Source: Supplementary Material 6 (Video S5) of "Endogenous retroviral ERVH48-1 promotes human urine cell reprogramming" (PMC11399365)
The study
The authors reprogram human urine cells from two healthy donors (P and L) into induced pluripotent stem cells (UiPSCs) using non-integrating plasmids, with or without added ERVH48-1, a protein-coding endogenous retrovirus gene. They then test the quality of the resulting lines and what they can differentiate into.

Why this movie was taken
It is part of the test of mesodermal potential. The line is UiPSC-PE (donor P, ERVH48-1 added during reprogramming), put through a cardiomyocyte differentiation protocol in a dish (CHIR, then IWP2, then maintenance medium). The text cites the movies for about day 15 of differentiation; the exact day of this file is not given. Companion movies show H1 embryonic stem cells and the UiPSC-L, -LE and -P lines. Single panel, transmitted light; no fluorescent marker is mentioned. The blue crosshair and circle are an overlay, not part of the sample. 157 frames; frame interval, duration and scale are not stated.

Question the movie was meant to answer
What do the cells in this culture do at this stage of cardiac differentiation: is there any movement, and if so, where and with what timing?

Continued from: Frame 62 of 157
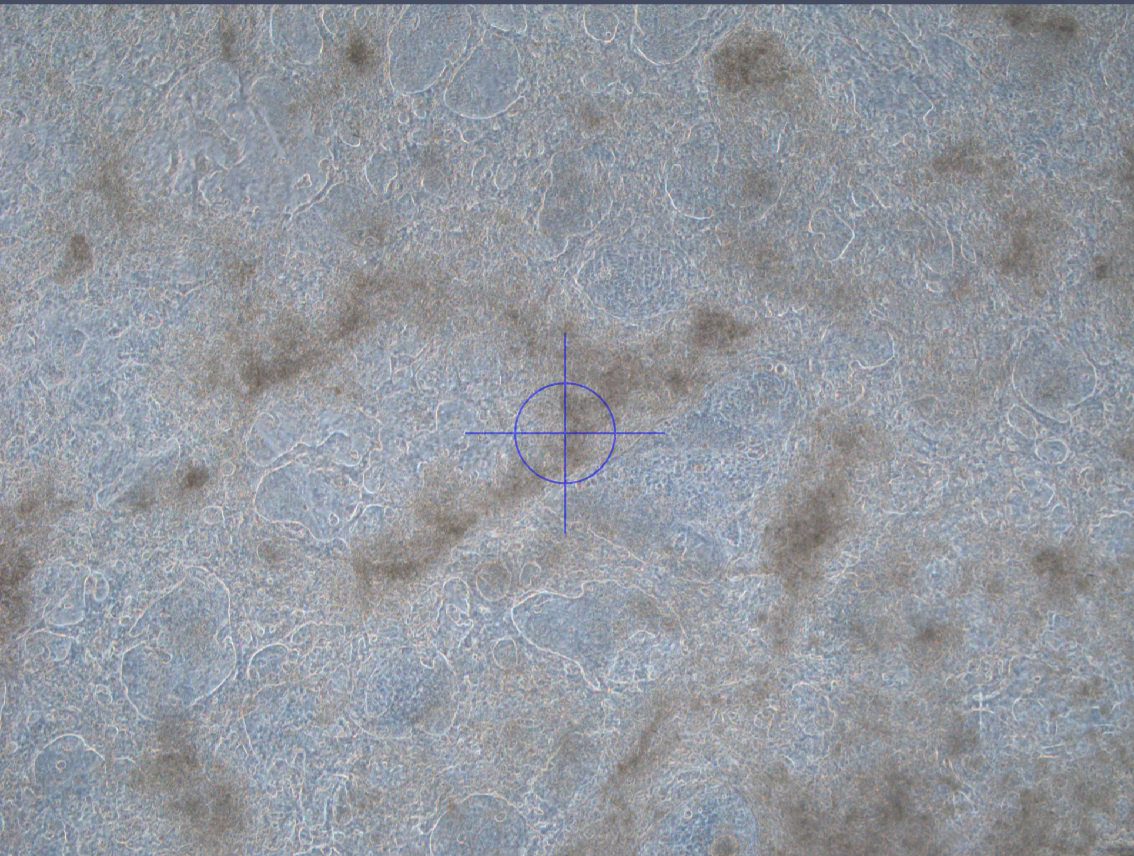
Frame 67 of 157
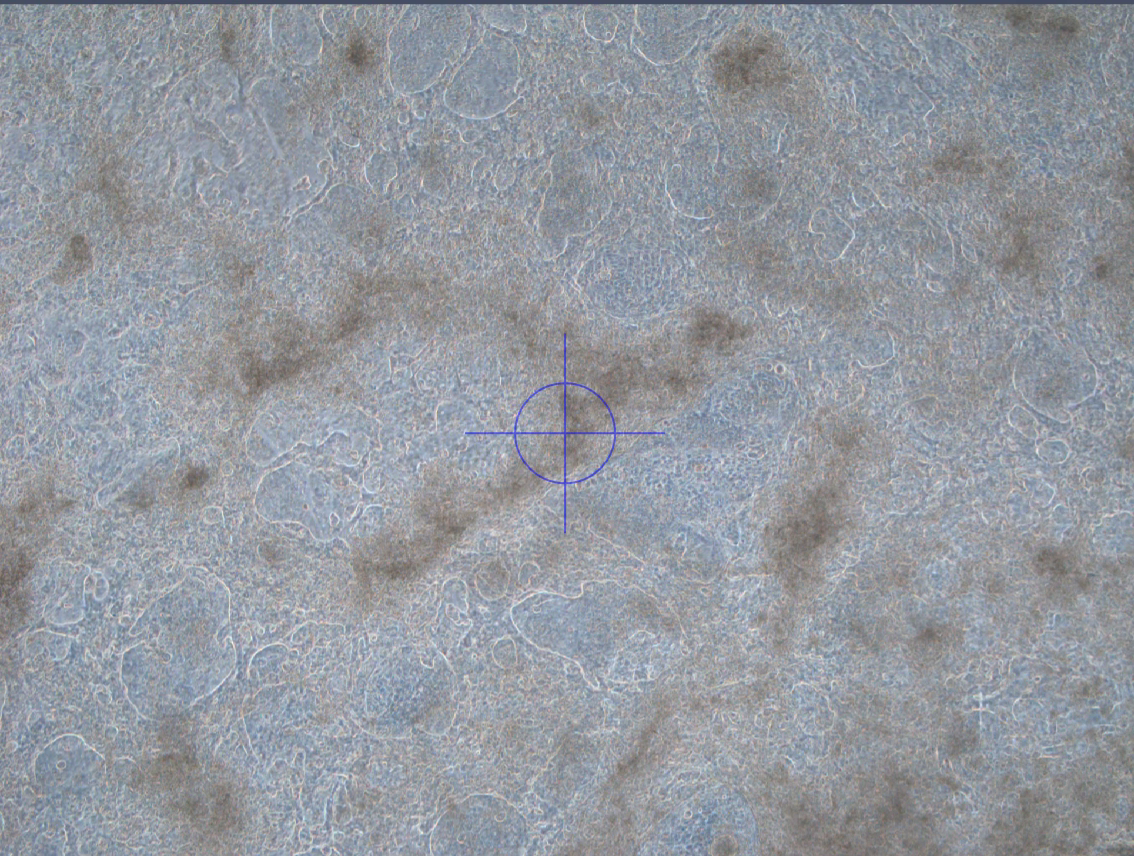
The third cord-side beat crosses the cord. The upper arm and the junction of the arms compact at about frame 63, the lower arm at about 65 and the dark clump farther along at about 67, roughly 8 frames after the beat began beyond the smooth area. The lobed patch between the arms is stretched as they shorten, and the small round body beneath the lower arm is dragged along with it. Thick tissue shortening in sequence while attached thin tissue is pulled is what a conducted contraction in muscle would do; simple passive tugging from the far corner should instead stretch the arms.

Beyond the ridge, the clumps are at their longest when this wave starts and begin their next stroke by about frame 67, again some 17 frames after the last. The order of the two sides has thus changed since they last coincided.

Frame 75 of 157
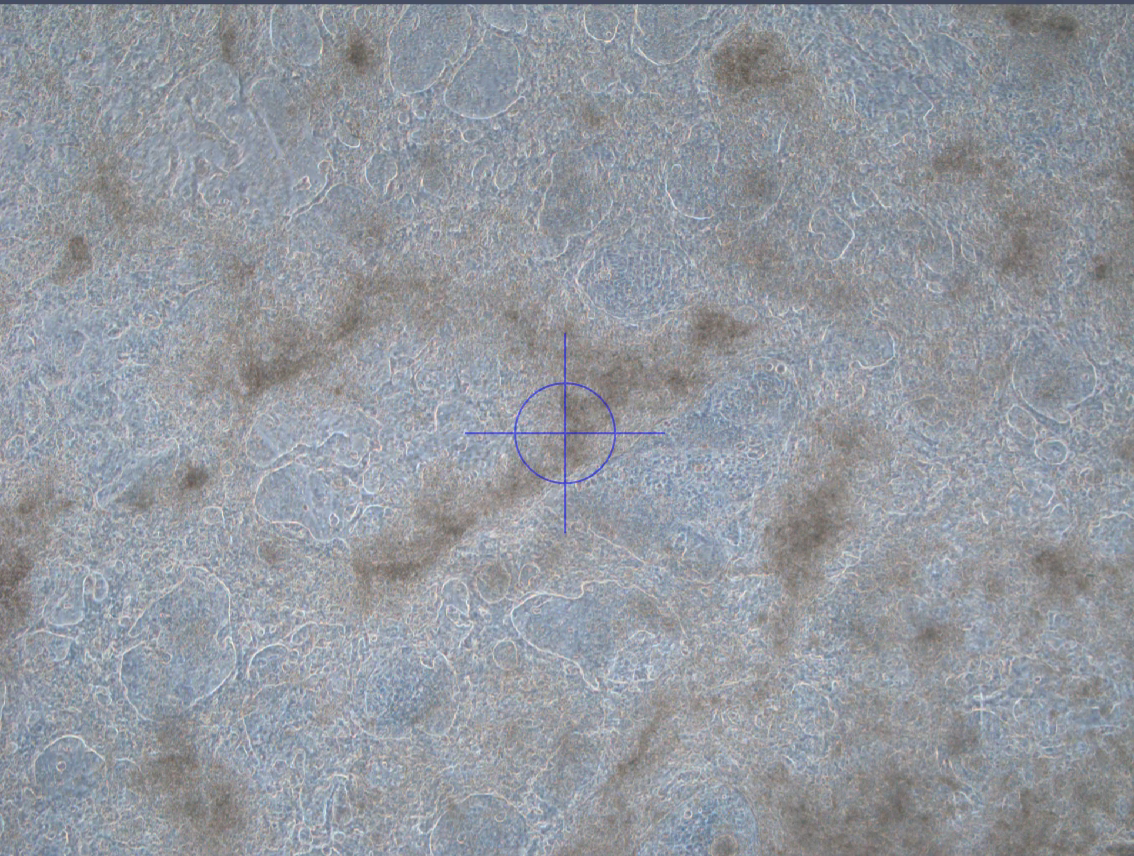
The cord side ends its beat by letting go along its whole length. The smooth area is held at its farthest point toward the cord until about frame 72; by about 74 the upper arm, the junction and the lower arm are all lengthening, nearly together, whereas they had shortened one after another. Recoil of the stretched patches may help pull them out, so the release need not follow the path of excitation.

Beyond the ridge, the clumps stay short until about frame 72 and are lengthening by 75. The ridge and the fine landmarks around it are carried outward until about frame 72 and then back. The ridge widens as the clumps shorten, so it is probably a passive link being stretched and not a beating site, despite being thick and dark like the cord.

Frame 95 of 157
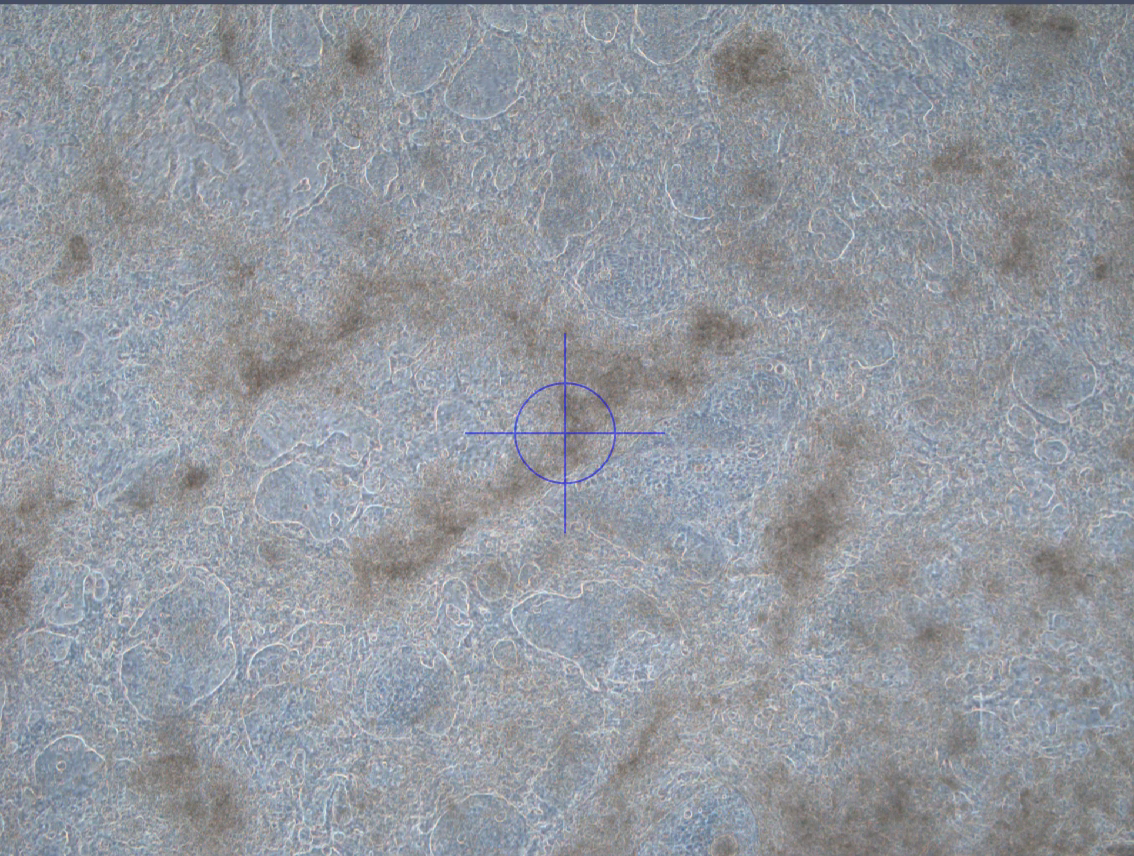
The cord side beats a fourth time, and strongly. Shortening starts beyond the smooth area at about frame 82, reaches the upper arm at about 86, the lower arm at about 89 and the clump at its far end at about 90. The smooth area is first snapped away from the cord and then, by about frame 93, drawn back toward it, a swing of about 4% of the lobed patch's width. The fine borders in this area shift with each swing, so they are not merely softening in place.

Beyond the ridge, the clumps shorten at about frames 84 to 86 and relax by about 94. Their intervals remain close to 17.5 frames, while the cord side has varied between about 23 and 27. Both regions keep beating without either capturing the other, which fits weak or absent electrical coupling between them.

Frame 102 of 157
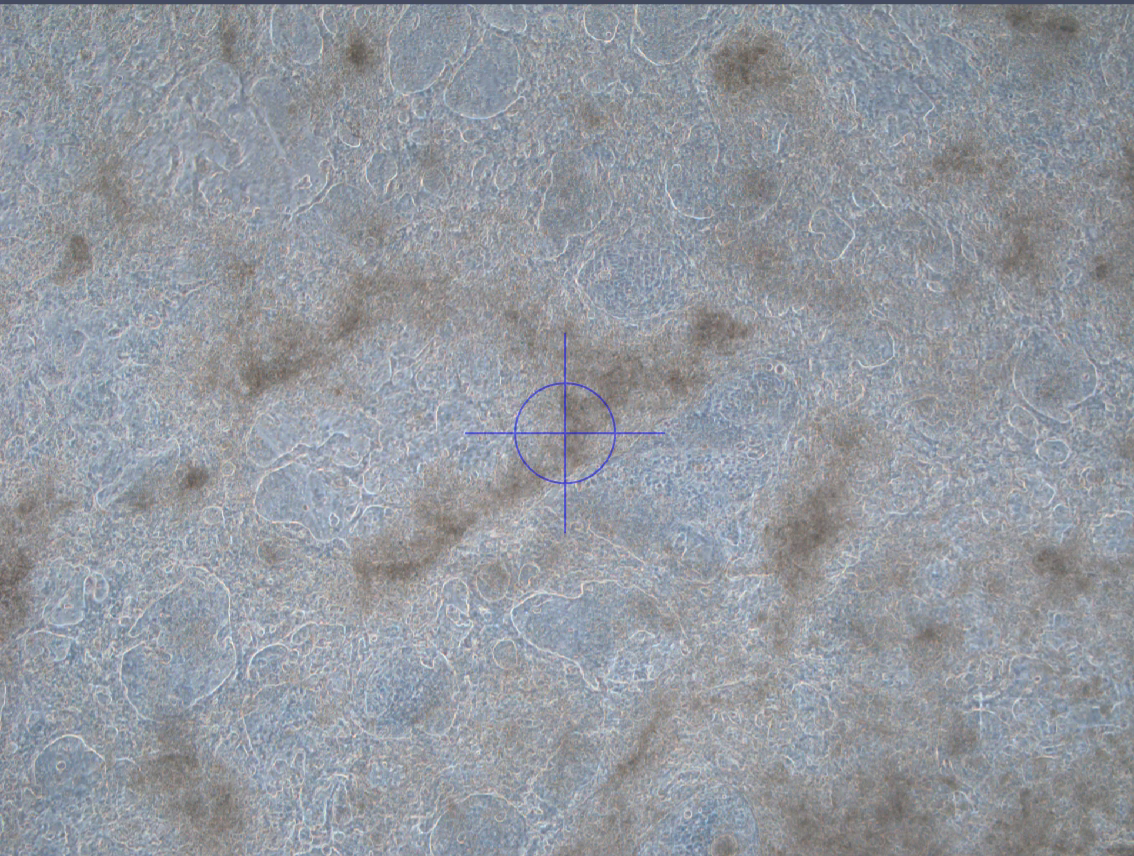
The cord side relaxes in sequence this time. The upper arm is half-way back by about frame 98, the junction and the clump at the far end of the side by about 100 and the lower arm by about 102. The smooth area slides away from the cord, back to its resting place, and the stretched lobed patch narrows. The borders on either side of the arm therefore shift as the arm lets go, in addition to any change in sharpness.

Beyond the ridge, the clumps are at their longest by about frames 98 to 100, and the upper ones begin to shorten at about 101. The arm has now gone through repeated cycles in which quick shortening is followed by a held phase and slower release, the usual form of a cardiac twitch.

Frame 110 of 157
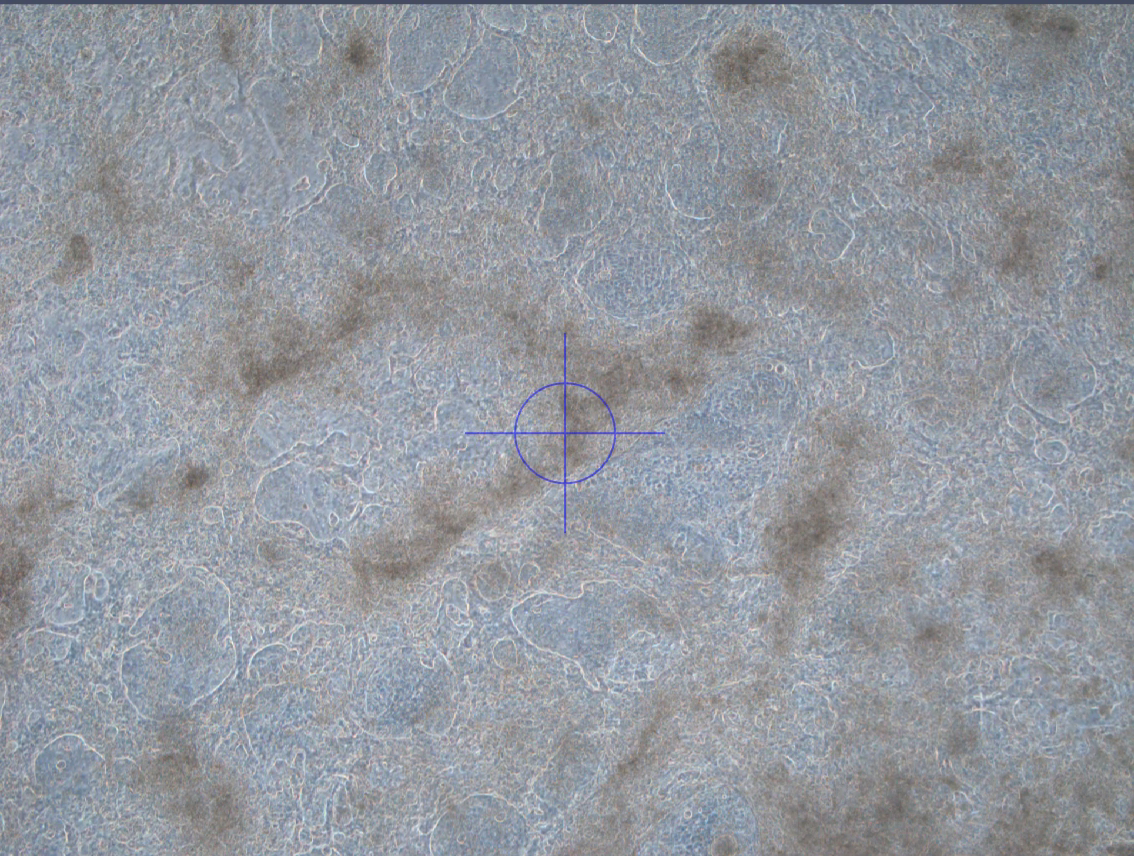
Both sides of the sheet start a beat at the same moment, about frame 103. On the cord side, shortening beyond the smooth area comes about 21 frames after the last, the shortest interval so far, and reaches the upper arm at about 108; the arm's darker, crisper margin coincides with it compacting. Beyond the ridge, the clumps shorten together and draw the ridge outward until about frame 106.

The two sides last coincided at about frames 32 to 33. In between, the cord side completed three cycles and the outer side four. Two clocks with periods near 23 and 17.5 frames should meet about every 70 frames, so the coincidence needs no signal between them. Weak coupling that pulled in this shorter interval is possible, but one early beat is thin evidence.

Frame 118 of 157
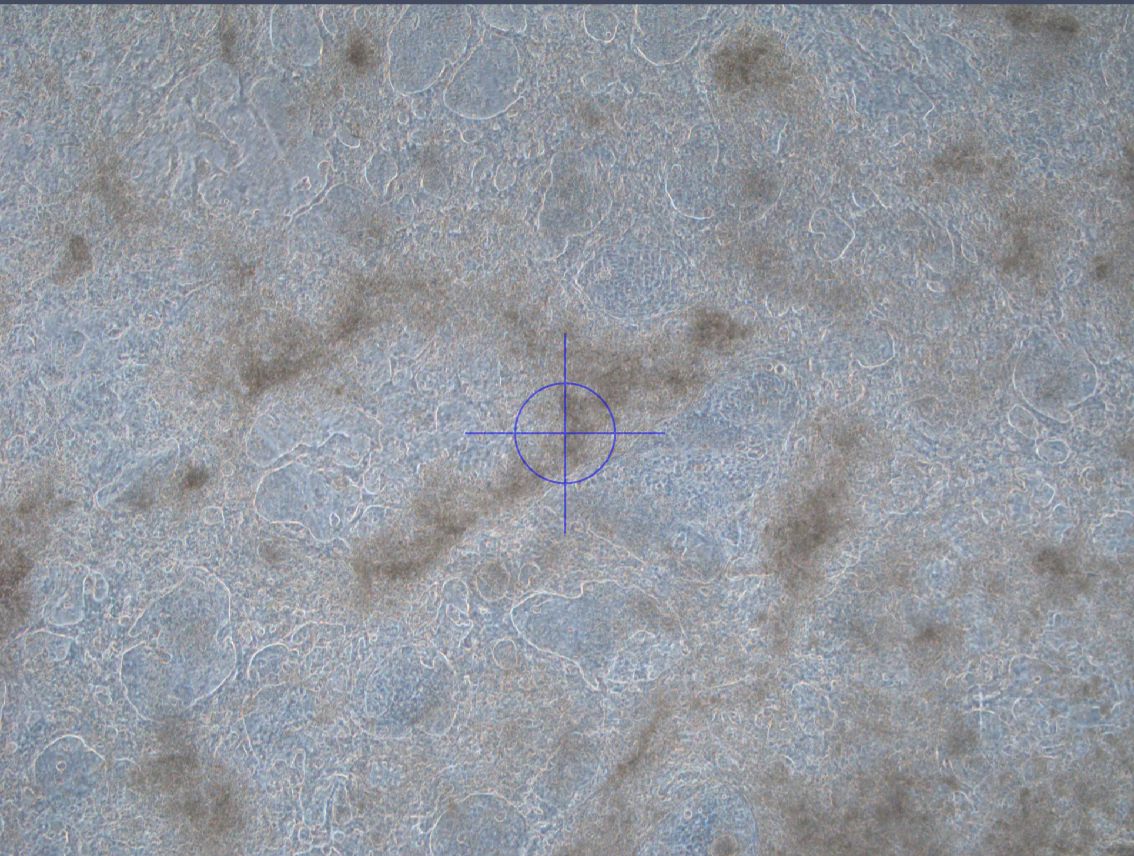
The wave completes its run along the cord and the outer side begins its next stroke. The lower arm and the dark clump beyond it compact at about frames 112 to 113, some 9 to 10 frames after the beat began, and the upper arm is lengthening again by the close.

Beyond the ridge, the clumps relax by about frames 111 to 112 and shorten again from about 118. The rounded patch and its ring neighbour move with them: they sit at their innermost position at first, then are drawn outward by a little over 1% of the patch's width by the end. The gap's abrupt sharpening may owe much to compression, but it lies in tissue that is truly displaced by each outer beat. The muscle probably lies in the dark clumps, which compact as the patch is pulled.

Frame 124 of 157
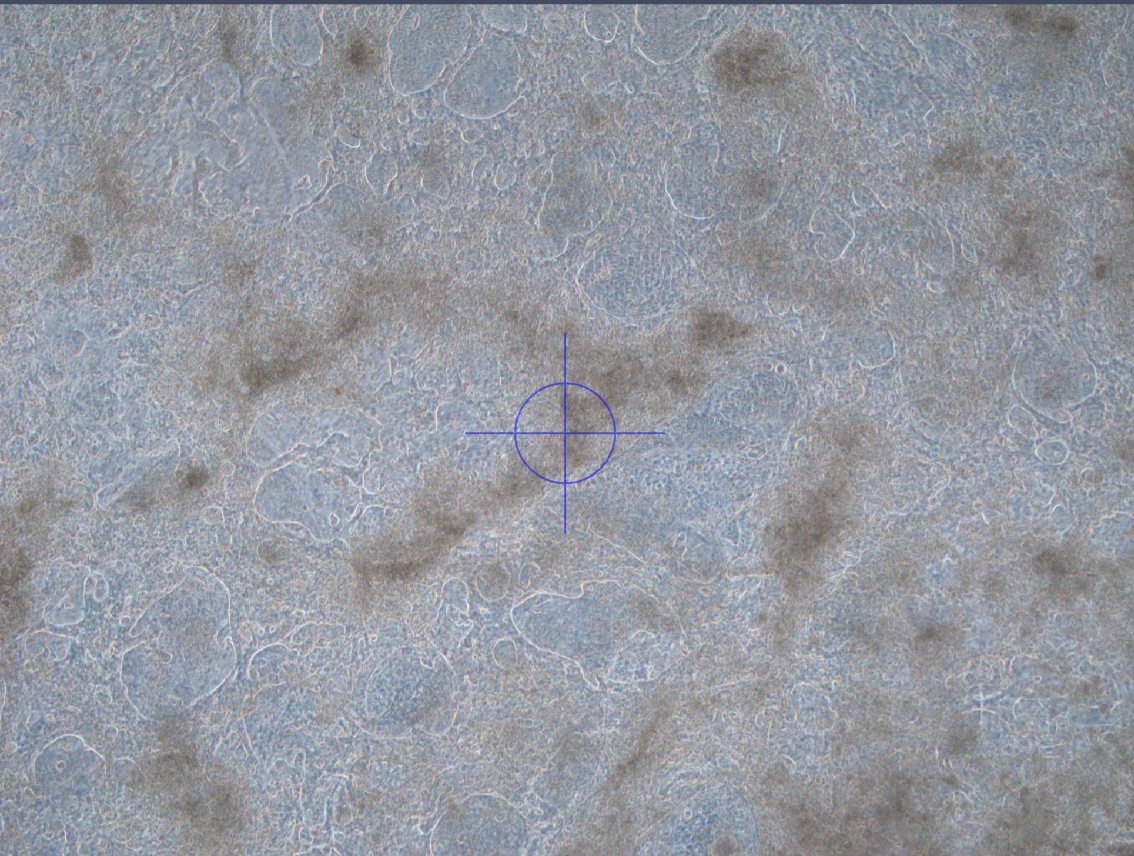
The outer side contracts while the cord side rests. The clumps beyond the ridge finish shortening at about frame 121 and draw the ridge outward, so that by about 123 it is stretched to its widest; spreading of its dark tissue could account for slight paling, though that is a guess. The rounded patch reaches its outermost position and is on its way back by the end, a clear return stroke.

On the cord side, the upper arm, the clump at its far end and the lower arm let go between about frames 119 and 124, and the smooth area settles at its resting place. With one region silent and the other at peak tension, the fixed tissue between cord and ridge still hardly moves. It seems too stiff or too firmly attached to carry a visible pull between the two.

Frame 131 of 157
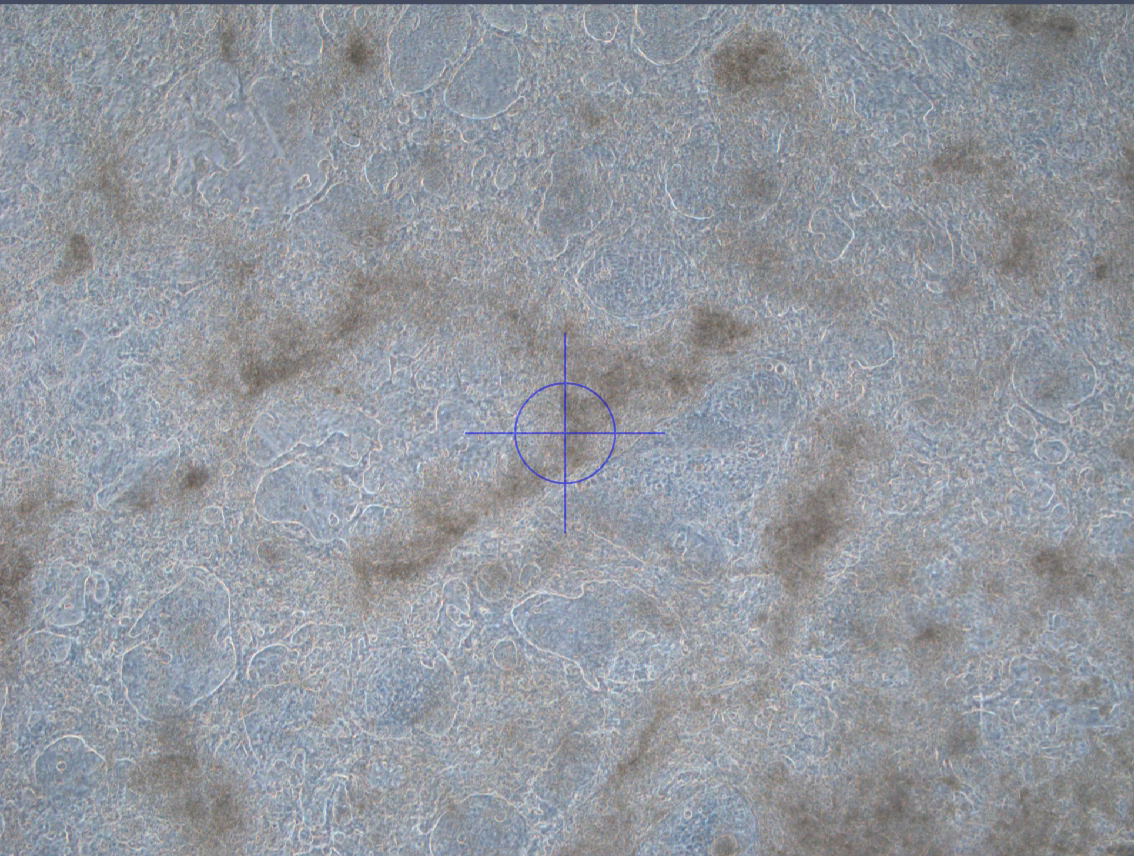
The cord side beats for the sixth time, and the order in which it contracts changes. Shortening starts beyond the smooth area at about frame 126, 23 frames after the last beat. Now, though, the dark clump at the opposite end of this side compacts at about frame 130, ahead of the upper arm, which only begins to compact at the close. In earlier beats that clump came at least 3 frames after the upper arm. A second pacemaker there, or a wave entering from tissue outside the view, probably reached it first; faster conduction by a hidden route is also possible. In other stem-cell-derived cultures the leading region often moves between beats (PMC8920264).

Beyond the ridge, the clumps relax by about frame 128 and the stretched ridge recoils, so its sharper upper end comes as it narrows again.

